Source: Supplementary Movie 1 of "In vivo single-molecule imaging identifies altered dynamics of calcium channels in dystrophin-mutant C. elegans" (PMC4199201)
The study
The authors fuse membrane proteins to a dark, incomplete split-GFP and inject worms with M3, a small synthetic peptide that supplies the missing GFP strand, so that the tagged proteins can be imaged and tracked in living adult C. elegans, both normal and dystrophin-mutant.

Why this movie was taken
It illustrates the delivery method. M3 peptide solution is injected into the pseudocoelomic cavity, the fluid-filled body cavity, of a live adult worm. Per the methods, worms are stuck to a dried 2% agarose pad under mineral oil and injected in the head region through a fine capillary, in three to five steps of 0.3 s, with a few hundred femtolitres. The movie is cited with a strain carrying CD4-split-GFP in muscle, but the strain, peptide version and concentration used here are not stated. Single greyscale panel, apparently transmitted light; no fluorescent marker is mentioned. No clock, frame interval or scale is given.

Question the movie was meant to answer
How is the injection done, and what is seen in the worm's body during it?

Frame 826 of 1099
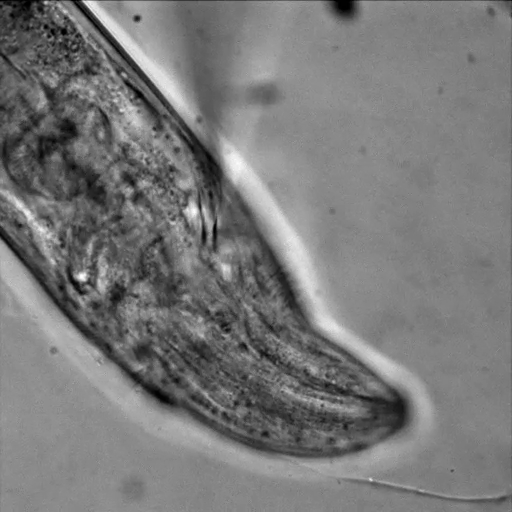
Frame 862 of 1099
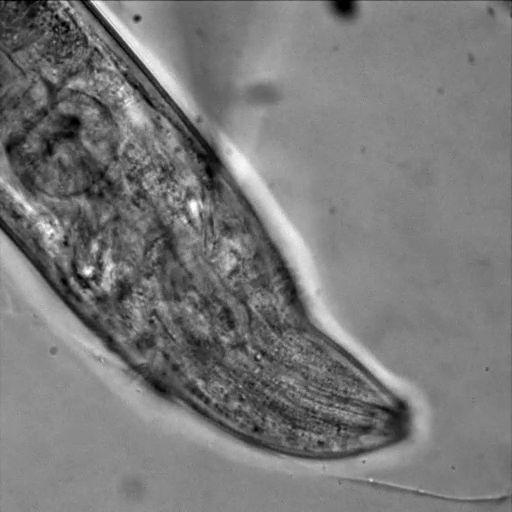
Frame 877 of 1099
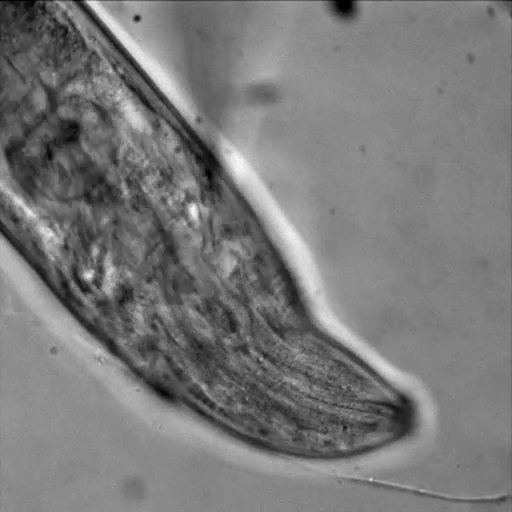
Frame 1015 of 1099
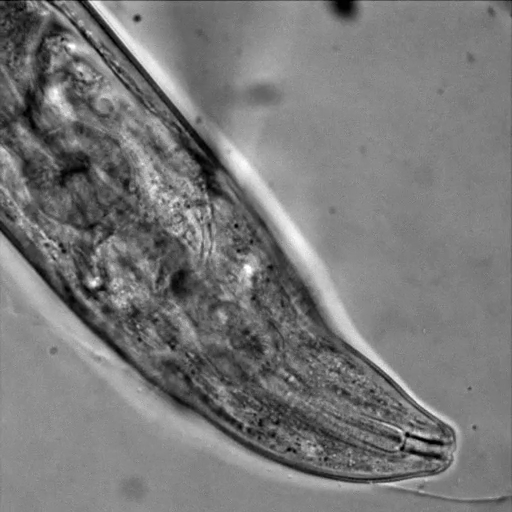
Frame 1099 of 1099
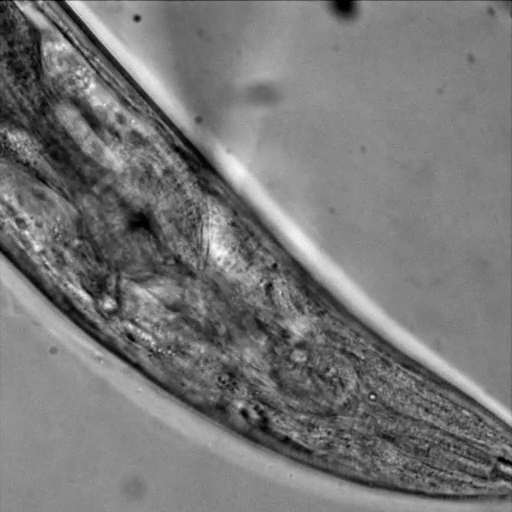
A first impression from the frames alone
Tissue beside the tip opens slowly before the first streaming burst. Seen: from 910 to 973 the small bright strip beside the tip becomes a broader pale granular zone reaching tailward along the flank, before the burst at about 992. The pad and capillary show no obvious move. Inference: fluid may seep from the capillary under steady holding pressure, or a tissue plane may separate gradually and prepare the path that later pulses use. Delivery might then be partly continuous, not only the timed steps. Slow focus change or the worm's rolling could mimic it, since the nose also comes closer to focus.

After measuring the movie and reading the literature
The "slow opening" is an abrupt step
In this one worm the pale zone beside the needle does not open gradually: it appears within about ten frames and then partly shrinks, which fits a first, weak injection pulse better than fluid seeping between pulses, although outflow itself cannot be seen.

What cannot be settled comes first: the movie has no dye, pressure record or clock. It can show when tissue moves, not whether fluid leaves the needle.

The first reader saw the tissue beside the needle become paler and wider between frames 910 and 973, and inferred a slow opening, perhaps by seepage. The widening is real. Its slowness came from viewing frames about 31 apart.

The flank between needle, terminal bulb and body wall hardly changes from 909 to 957 (pale fraction 0.244 to 0.268), within its range over frames 690-953 (0.217-0.289). It then reaches 0.362 by 967 and falls to 0.327 by 991. The step and later fall appear in 25 of 25 box placements and in 3 of 3 boxes that follow the tissue. The images and kymographs show the same abrupt change. Between 953 and 961 the flank shifts 5.4 px tailward, away from the needle, then partly returns; nose, shaft and pad move less than 1 px meanwhile.

The likeliest cause is a first, weak injection pulse. This event and the three later bursts share paired on/off motion 8-12 frames apart and similar pale rises, and four pulses fit the three to five steps in Methods. Several results weaken this. Three earlier jerks of the whole worm have the same duration, though they go headward and, in two, the needle moves. Clear tailward motion is present in three of four events, not all. The nose is still only in the first.

Focus does not readily explain the step: nose sharpness changes little then, and a larger change near 900 has no pale step. It does track the later fall closely (r=-0.98), so some of that fall may not be recoil. A compression refresh lands on 961, after the change began.

Steady seepage predicts growth between pulses; the area shrinks instead. The small rise before 955 overlaps a 2-px needle shift and worm movement. Seepage too slight to see remains possible, since a published protocol uses a holding pressure.

The source paper reports timed steps but no tissue time course, in Fig. 1, Supplementary Figs 1-2 or the supplement text. The nearest paper opened, PMC13067155, injects at the same place and judges success by visible spread. What is left is that 55-74% of the first opening persists to 991. Whether it helps later flow is untested, and this is one worm; the other movie opened shows no injection.

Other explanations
1. Worm twitch or needle handling at 957 (about 12%). For: live worm; three earlier reversible jerks of the same length; needle nudged at 929-943. Against: those jerks move the whole worm headward, in two the shaft moves 2-4 px, and the largest pale rise before 955 is 0.053; at 957 shaft and nose are still.
2. Focus or rolling (about 8%). For: nose sharpness correlates with pale area over 955-967 (r=0.97) and, inversely, over 967-991 (r=-0.98), so part of the later fall could be focus or sliding tissue. Against: over the step nose sharpness changes only 12.2->12.8, and its larger rise from 10 to 14 at 897-913 has no pale step; the fall survives tissue-following boxes.
3. Steady seepage under holding pressure (about 5%). For: slight drift before 955 (slope 0.0005-0.0006 per frame); such pressure is used in a published protocol. Against: drift is within baseline and overlaps needle and worm motion; area falls after the step. Small seepage remains untested.
4. Gradual tissue-plane separation before pulsing (about 3%). Against: about 10-frame onset, then partial closure.
5. Compression refresh every 24 frames falls on 961: a whole-field effect, while the change is local and begun by 959. About 2%.

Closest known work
- Nearest: PMC13067155 (opened): peptide injection into the worm head just behind the dorsal terminal bulb, judged by visible spread near the bulb, with a dye video and a holding pressure setting. Same: local spread at the same site. Differs: no frame-wise opening and recoil, no test of outflow between pulses.
- PMC4199201 (source, passages): timed 0.3 s steps; no tissue response described.
- PMC7143065 (passages): pressure pulses expand the gonad; different compartment.
- PMC9840533 (passages): pressure-switched gonad injection; nothing on seepage in those passages.
Left as new: only the frame-level detail that one weak first opening partly persists, in one worm.

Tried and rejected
- Linear ramp: fits worse than a step.
- Box placement or tissue sliding out of the box as cause: rejected, 25 of 25 placements and 3 of 3 following boxes.
- Focus as cause of the step: disfavoured, but it may contribute to the later fall.
- Capillary or pad move at the step: 0.7 px or less.
- Body bulging: dorsal edge about 1 px; ventral edge matching hit its search limit and is unusable, so swelling is untested.
- Pulse length as a fingerprint: weakened, since 3 earlier whole-worm jerks share it; whether those are needle handling or blocked pulses is unresolved.
- A still weaker event at 921-939 (about 1 px): confounded by the needle move.
- Search on holding-pressure leakage found nothing relevant.

